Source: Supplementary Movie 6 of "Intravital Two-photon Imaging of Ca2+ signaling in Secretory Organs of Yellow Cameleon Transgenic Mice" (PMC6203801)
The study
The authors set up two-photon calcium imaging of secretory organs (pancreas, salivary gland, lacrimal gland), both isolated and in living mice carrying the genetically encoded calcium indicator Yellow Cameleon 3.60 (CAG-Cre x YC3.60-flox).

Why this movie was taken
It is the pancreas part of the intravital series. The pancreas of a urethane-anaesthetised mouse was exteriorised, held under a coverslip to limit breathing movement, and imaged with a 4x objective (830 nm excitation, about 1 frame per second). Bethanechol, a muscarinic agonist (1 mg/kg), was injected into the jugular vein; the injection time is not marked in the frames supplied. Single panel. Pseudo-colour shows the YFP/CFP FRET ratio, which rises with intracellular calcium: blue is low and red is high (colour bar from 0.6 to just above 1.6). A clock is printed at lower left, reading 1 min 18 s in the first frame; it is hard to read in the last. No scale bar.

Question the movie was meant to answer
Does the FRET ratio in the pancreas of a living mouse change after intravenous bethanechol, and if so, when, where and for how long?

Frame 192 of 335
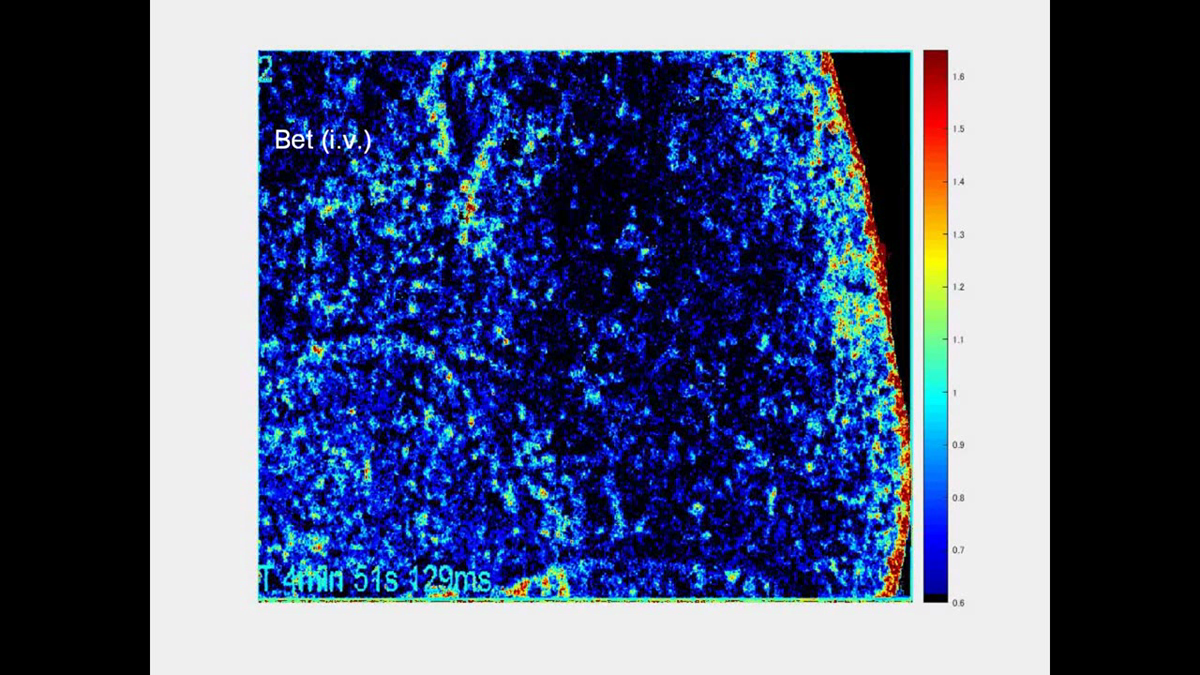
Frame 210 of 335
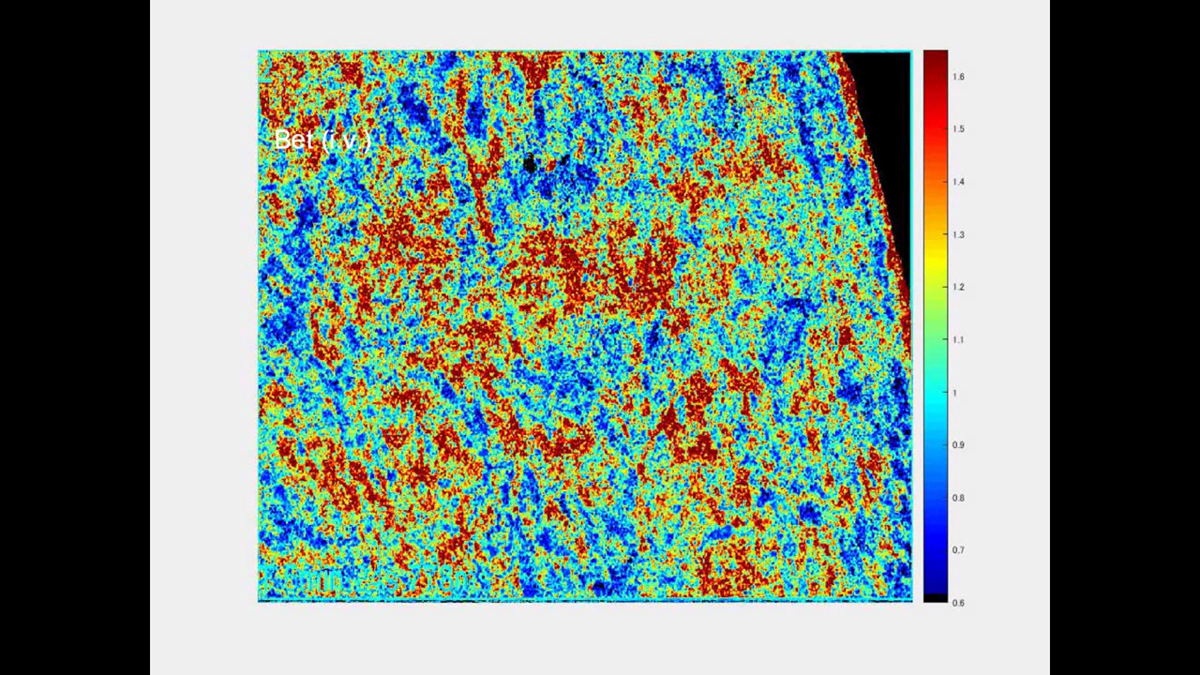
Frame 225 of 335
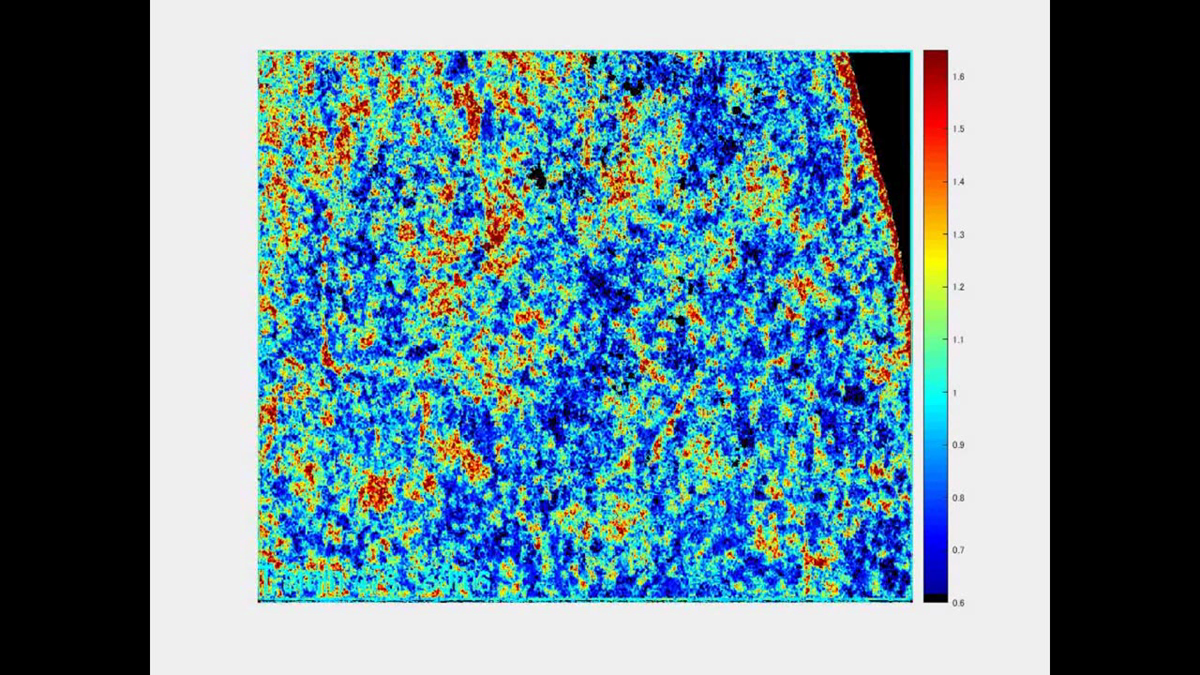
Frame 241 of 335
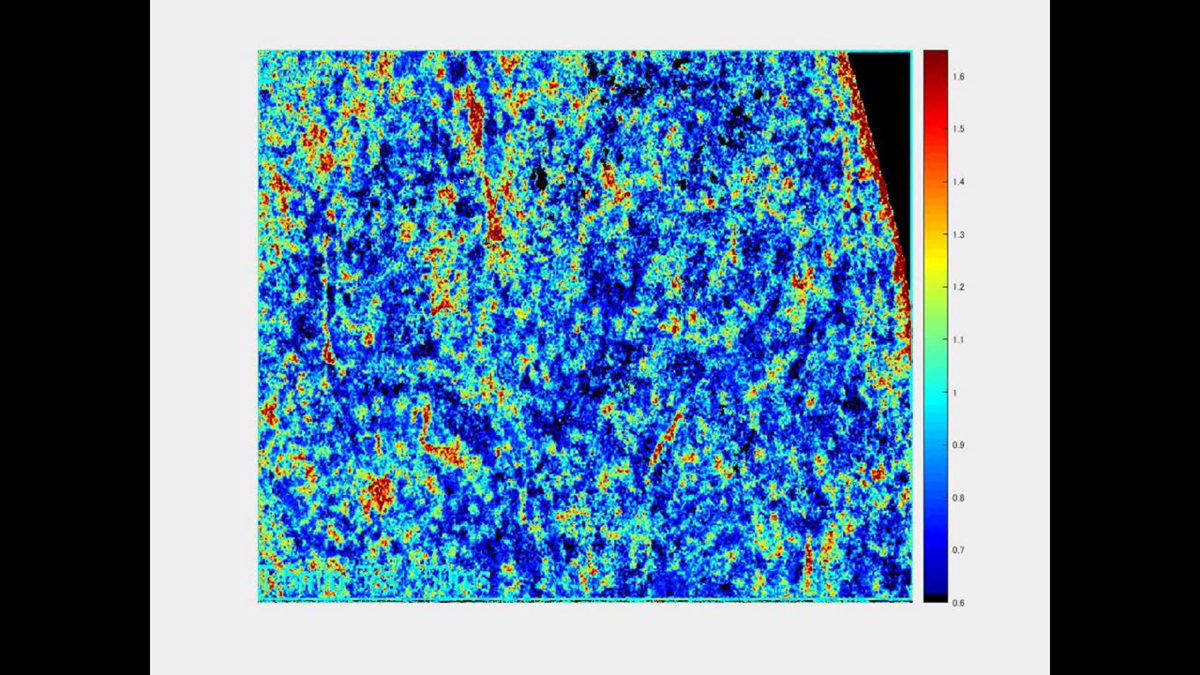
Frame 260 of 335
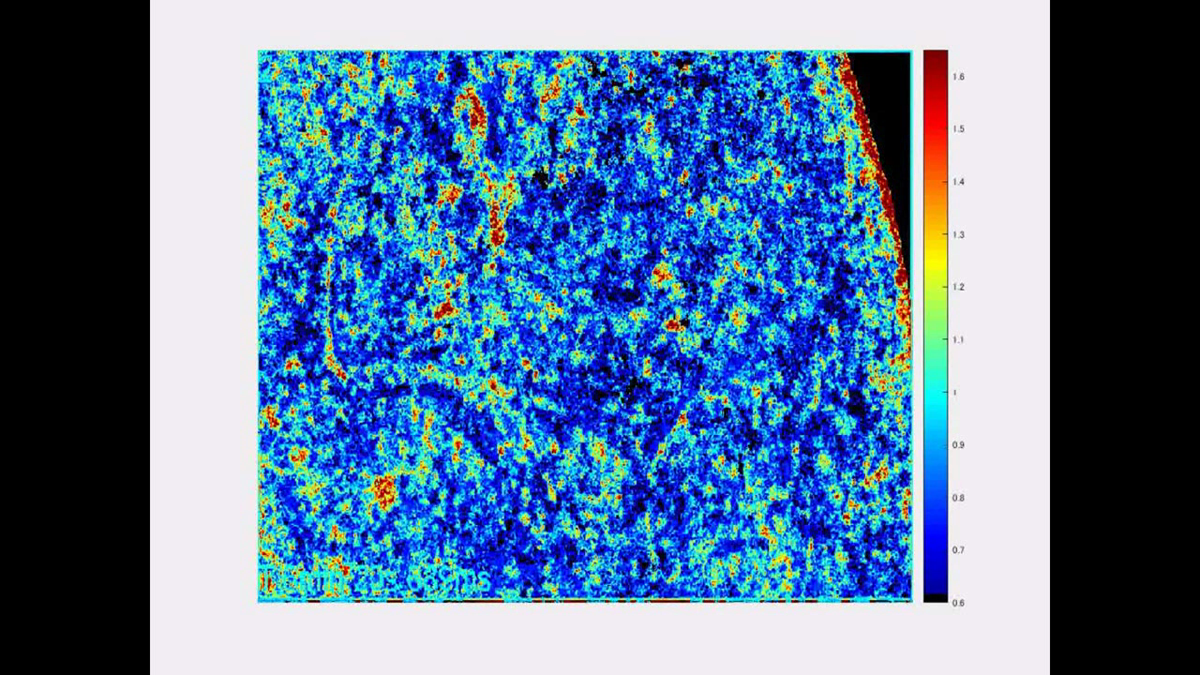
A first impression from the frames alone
A duct- or vessel-like strand is among the earliest strong responders and one of the last structures to recover. Seen: at frame 192 there is at most a faint line here. At frame 200, the first response image, the strand is already near the top of the scale while much of the tissue around it is still about 0.8 to 1.1. It is sharp in frames 219 to 266, still traceable at 297, and faint at 333. My notes left open that the slide brought it into focus, but it appears at frame 200, before appreciable sideways movement, and its later displacement matches the gland's slide. Pure unmasking by sideways movement is therefore unlikely, although an axial shift at onset remains possible. Inference: a non-acinar compartment (intercalated or interlobular duct, or endothelium or mural cells of a vessel) may respond at least as early as the acini and recover more slowly. Known: muscarinic receptors occur on duct cells and endothelium as well as acini. Endothelial calcium could couple secretion to local blood flow.

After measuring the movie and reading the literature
A thin pancreas strand responds strongly, recovers slowly
In one movie of a living mouse pancreas, one thin straight strand of unknown identity lights up in the first image after a nerve-mimicking drug and fades more slowly than most other lines in the tissue, but the gland moved at the same time, so part of this could be the strand coming into view.

The tests that would settle this cannot be run: the movie gives no separate CFP and YFP, no depth series and no cell marker. What follows concerns one strand in one mouse.

When bethanechol reaches the pancreas, the whole field turns from blue to yellow and red in one image. A thin straight strand in the lower centre, absent before, is then one of the clearest lines in the tissue. Was it early, is it slow, and is it calcium?

It is real. The movie holds 37 distinct images about 11 s apart. Registered back, the strand's place has no contrast in 20 of 20 pre-drug images, then 1.21 against 0.82 beside it in the first response image, frames 193-201. Its rank as a line goes from 116 of 156 to 2 of 169. Whether it precedes the acini is unknowable here, since both rise within the same image.

It is slow in mid-recovery but not last. I picked 82 lines blind in the first response image and measured them identically. At frame 234 the strand keeps 84% of its rise against a median of 41% (0 of 81 others as high), at 261 55% against 27% (1 of 81). By 297 6 of 81 match it, and by 332 12 of 81. One other line decays almost identically, so this may be the slow end of ordinary variation. A peak near the top of the display scale could also exaggerate the fraction remaining.

Movement is the main doubt. The shift was under 4 px at onset, then about 40 px down and 26 px right. With the strand masked, the surrounding texture matches its pre-drug state worse than in 33 of 35 patches by rank (only 2 lower), though dark tissue generally matches poorly. During recovery it matches worst of all 35, so plane drift may contribute to the fading itself. A second line at the left appears with the response and never fades, as newly exposed tissue would. Our strand does fade, at a nearly fixed position, which favours calcium. Methods give 5-um steps to 50 um; that each image is a full stack is my inference.

Identity is untested: duct, vessel wall, nerve sheath or a row of acini. A study of live lobules states that ACh does not act on stellate cells, which makes those less likely.

Fig. 5C and the passages read show only the organ-level response. The nearest outside work opened, duct-cell calcium in slices, used bile acid ex vivo. What is left as new is small: a single strand, probably a calcium transient, with slower mid-recovery than other lines.

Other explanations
Two separate questions.
A. What makes the strand appear?
1. Calcium transient: ~55% (above).
2. Axial or rotational shift brings in a different structure: ~30%. For: with the strand masked out, surround correlation 183->193 is 0.37 (2 of 35 patches lower, median 0.54); 183->332 is 0.26 (5 of 35 lower, median 0.43); 261->332 is 0.32 (0 of 35 lower, median 0.62), so plane drift could also cause part of the fading. With the strand included 183->332 is 0.27, about the chance 95th percentile of 0.26. A second thin branching line at left rises in the same images (contrast 0.14 at 183, 0.40 at 202) and stays (0.35 at 332), as unmasking would give. Against: our strand fades to 0.09; equally dark patches give 0.31-0.52 at 183->193, so 0.37 is not unusual for dark tissue.
3. Low-signal ratio artefact along a cleft or vessel, or other: ~15%. For: the dim gland edge is always red. Against: that edge is red before drug; the strand is at the floor then.
Noise or compression: excluded, the line is found at the tracked place in 17 successive distinct images.
B. If calcium, in what? Duct, endothelium, mural cell or nerve sheath together ~55%, acinar cells lined along a lobule border ~45%. Shape and slow decay favour the first only weakly. One other blind line (x 448, y 153 in the 193 image) had nearly the same decay (0.81, 0.52, 0.26, 0.16), so the kinetics may lie in the ordinary spread of the tissue.

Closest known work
Nearest opened: PMC6203801, the source. Same movie, same drug; it reports the organ-level transient only. What is left as new is one strand, in one mouse, with slower mid-recovery than other lines; its cell type is not known.
PMC6668154 (opened, passages): calcium responses of duct cells in mouse pancreas slices, with displacement of some cells during the response; bile acid stimulus, ex vivo.
PMC6046068 (opened, passages): calcium in acinar, stellate and nerve cells of live lobules; states ACh acts on acinar but not stellate cells, which argues against a stellate strand.
PMC8305080 (opened, passages): ACh responses of acinar and beta cells in slices; no duct or vessel kinetics in the passages read.
PMC7843926 (abstract only): islet microvessels in human slices. PMC9165796 (abstract only): acinar calcium in slices.
Six searches found no comparison of duct or vessel with acinar recovery in a living pancreas; they cover titles and abstracts of open papers only.

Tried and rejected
Pre-drug faint line: +/-8 px search gave contrast 0.03-0.06, no more than texture. Earliest responder: not testable, one image covers onset. Last to recover: rejected. Pure sideways unmasking: unlikely, 3.8 px at onset. Selection bias of the template: tested with 82 lines all chosen blind at 193; mid-recovery slowness survives, late slowness does not. A shared property of other linear structures: not supported. The upper-left Y leg is raised before drug (1.20 at 183; 1.21 at 332) and the left line stays up; of 82 blind lines only 2, the strand and one other, were absent before (contrast <0.1) and still clear at 234 (>0.25). Texture match as a test of plane change: suggestive, not decisive.

